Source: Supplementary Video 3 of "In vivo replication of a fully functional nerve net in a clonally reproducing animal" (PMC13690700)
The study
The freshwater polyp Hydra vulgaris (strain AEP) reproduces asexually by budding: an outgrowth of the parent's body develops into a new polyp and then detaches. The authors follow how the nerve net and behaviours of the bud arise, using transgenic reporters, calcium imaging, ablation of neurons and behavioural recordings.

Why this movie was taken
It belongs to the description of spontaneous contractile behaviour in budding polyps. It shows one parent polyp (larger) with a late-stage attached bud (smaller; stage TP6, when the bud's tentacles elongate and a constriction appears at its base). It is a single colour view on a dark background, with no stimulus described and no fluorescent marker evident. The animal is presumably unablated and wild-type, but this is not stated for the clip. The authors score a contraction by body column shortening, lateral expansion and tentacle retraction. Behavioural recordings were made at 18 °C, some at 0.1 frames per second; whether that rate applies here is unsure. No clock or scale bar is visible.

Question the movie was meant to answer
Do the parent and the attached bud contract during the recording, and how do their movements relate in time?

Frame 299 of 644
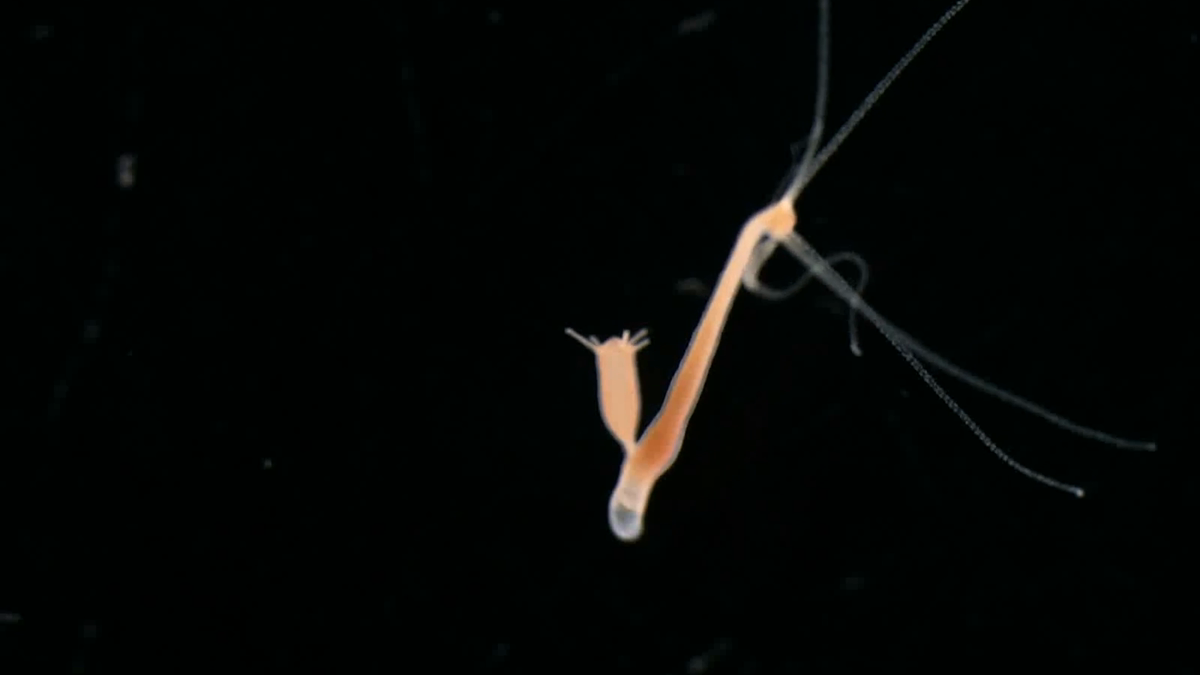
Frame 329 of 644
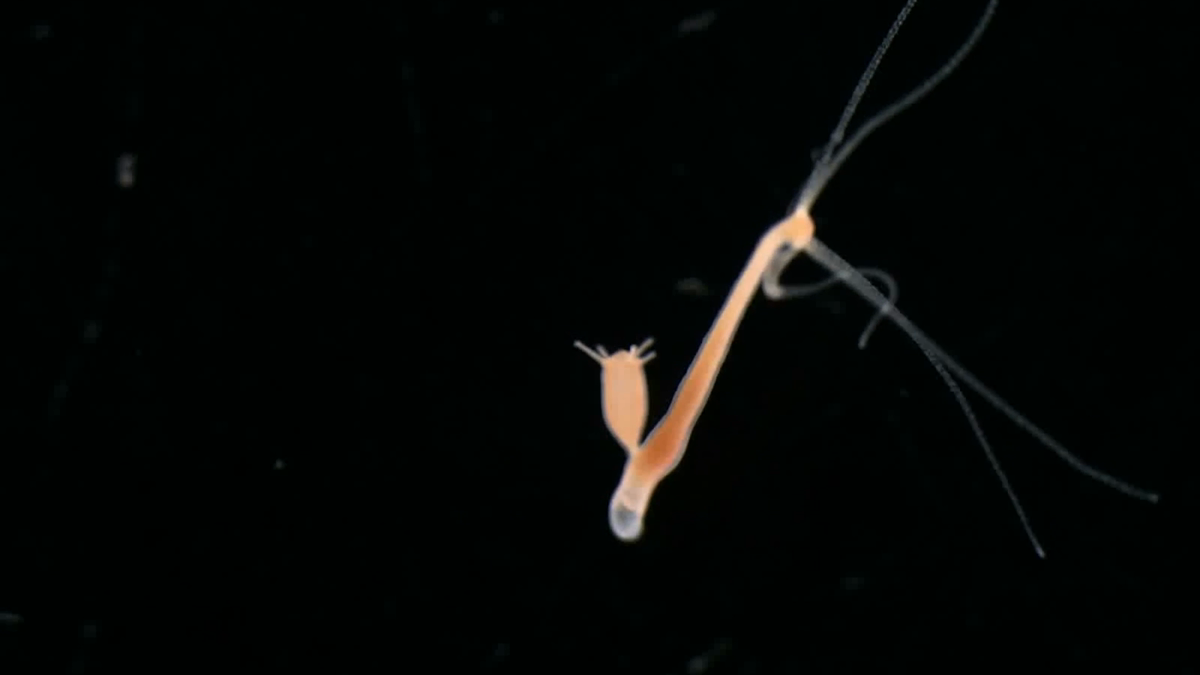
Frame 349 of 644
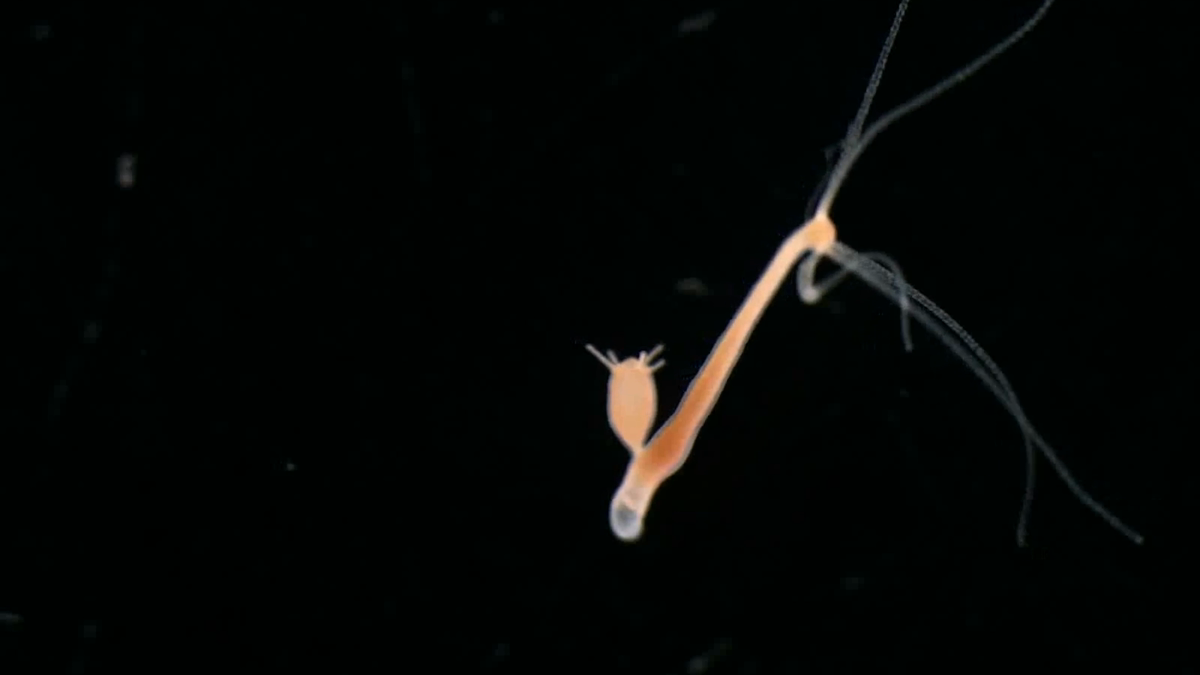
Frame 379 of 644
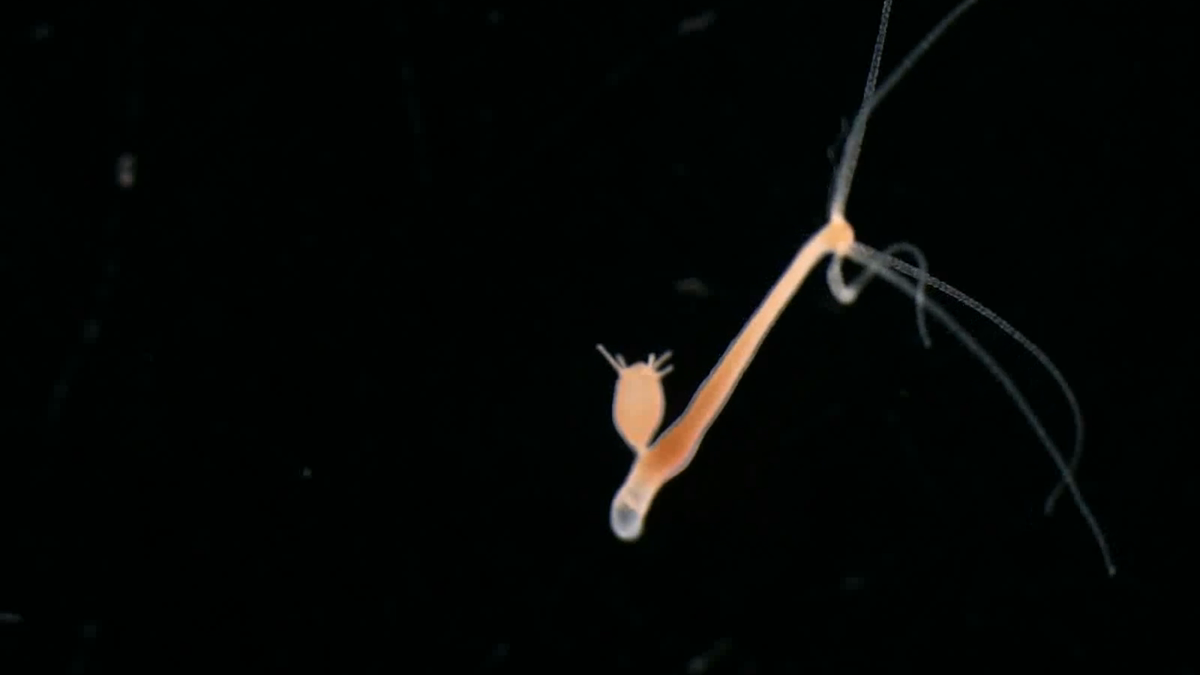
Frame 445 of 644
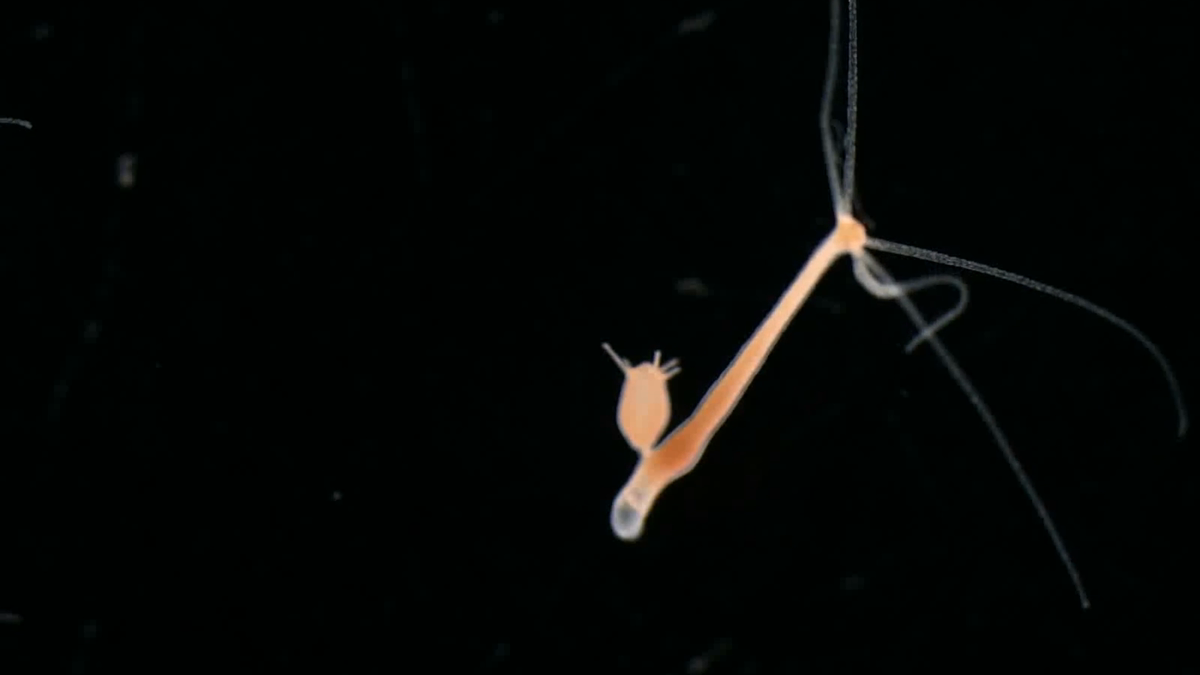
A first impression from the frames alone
The bud appears to gain volume as it contracts and does not lose it on relaxing. Seen: the bud shortens by about a third and broadens by about half, and is still clearly broader than at the start when half the length is back at 643. If the column is round, these proportions imply roughly a quarter to a third more volume, more than constant-volume shortening would give. Inference: gut fluid may enter from the parent through a still-open junction, or water may enter osmotically. The bud could act as a side chamber of the parent's hydrostatic skeleton, so fluid exchange could couple the two bodies even if their nerve nets did not. A flattened bud turning its broad side would look the same.

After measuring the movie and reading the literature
Contracting Hydra bud widens more than shortening explains
In the one bud contraction filmed, an attached Hydra bud got about 30% shorter but nearly 50% wider, so if it is round it holds about a quarter more volume, but a single camera view cannot tell real filling from a changed cross-section, and the parent showed no loss of matching size.

A Hydra polyp is a fluid-filled tube, so shortening should widen it by a set amount if its contents stay constant. In the one bud contraction filmed (1 of 1, one animal), the bud widened more than that. From tentacle ring to neck it went from 130 to 91 px long while mid-column width went from 34 to 51 px; constant volume predicts 41 px. At the end it was 109 px long and 46 px wide, against 37 px expected. Treated as round, it gained about 25%, or 25-31% across thresholds with another cut. At the end the excess was 29% by the better cut but 21-23% by the other, which also shows a slight late fall. The estimate was flat for over 120 frames before, and rose from the first contraction step.

What is seen is a change of outline. That volume was gained is untested, because depth was assumed. A second view and gut dye would decide, and neither exists. The test that could be run went against filling from the parent: from just before the contraction to the bud's shortest phase, the parent column lost about 4k px3 while the bud gained about 25k. The parent is 8% smaller when compared at matched length, but most of that difference arose before the bud contracted. Its peduncle and belly segments did shrink later, which favours inflow, yet the parent was also lengthening. Parent bending leaves several percent uncertainty, so inflow is weakened, not excluded.

A cross-section that is not round, with some tilt, is the better explanation. Video 4 shows that pose and cut can shift apparent bud volume by about 25% while the bud narrows. Pure tilt would need about 37 degrees, which the head view argues against, and the tentacle pattern argues against turning from frame 291 to 401, though the bud has turned by the end. The incomplete reversal speaks against a simple pose account. Osmotic uptake should not switch on with contraction; drinking by the bud cannot be seen.

Adult contraction is thought to wring water out, the opposite sign. The paper counts contractions and measures peduncle width, and its authors state that the gastric cavity is shared, but I found no bud volume or fluid exchange in the text, supplement or Fig. S7; the Fig. 4 image was unavailable. No matching result turned up in searches. The excess widening is real in this clip, did not have a second case to test it, and most likely has an ordinary geometric cause.

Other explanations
1. Gut fluid enters from the parent through the neck: about 20%. For: the gain starts with the contraction; the neck outline goes from 12.5 to 16.6 px (outline only, not lumen); a common gastric cavity is stated by the authors. The parent's peduncle segment falls 57.5k to 52.7k and the belly segment 77.0k to 67.5k from frames 253-281 to 583-643, though a fixed arc also thins as the parent lengthens (354 to 384 px). Compared at matched parent length (frames 155-187 and 463-521) the parent is 18.7k, 8%, smaller. Against: 14.9k of that 18.7k was gone by 253-281, before the bud contracted and while bud volume was flat. From 253-281 to 403-461 the parent total fell 3.8k while the bud gained 24.8k; from 283-301 to 403-461 the parent rose 3.8k while the bud gained 17.5k (threshold 90). Thresholds 70 and 120 also show small falls (about 1.6k and 3.4k). Parent bending out of plane gives several percent error, so a loss is not strictly excluded. A contracting bud should also expel fluid. Video 4 is ambiguous: bud volume steady once the parent is contracted, but an apparent rise during frames 44-68 while pose changed. 
2. Osmotic uptake: under 5%; volume flat for over 120 frames, then an abrupt rise with contraction. 
3. Drinking through the bud mouth: about 5%; would need no loss in the parent; no opening seen, but resolution is low. 
4. Segmentation or scale artefact: about 5%; gain present at three thresholds and two base cuts. 
Colour and shading gave no depth cue.

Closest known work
Nearest opened: PMC7452734 (passages). Hydra accumulates water in the gut cavity, swells and contracts, proposed to wring out the excess. Same: body width and fluid linked to contraction. Differs: adults, and the expected volume change has the opposite sign. Left as new: only the excess widening of one attached bud, cause unknown. 
PMC8144215 (opened for keywords volume, gastric cavity, fluid: no match): neuron circuits for contraction. 
PMC8664257 (not opened, abstract): osmotic inflation and deflation of regenerating Hydra spheroids; no bud or parent. 
PMC4659590 and PMC4567339 (not opened, abstracts): gastrovascular flow and nutrient spread in the colonial hydroid Podocoryna; connected polyps, but not a Hydra bud contraction. 
No paper on bud volume during contraction; older Hydra physiology papers lie outside this search.

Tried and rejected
First segmentation failed. Cutting at the crotch row left out neck tissue unevenly and was replaced by the shortest neck cut; its lower end values (21-23%) are kept as a bound. Parent volume by geodesic slices was dominated by tentacle bases and head bending and replaced by centreline radii. Colour and cross-profile as depth cue: uninformative. Estimator control on the video 4 parent plus overlapping bud: volume rose about 6% while length fell 35% (415k to 442k, frames 1-24), jumped to 550-690k at frames 30-34 when bud and parent outlines merged, and fell 372k to 327k over frames 196-261; not a clean control.

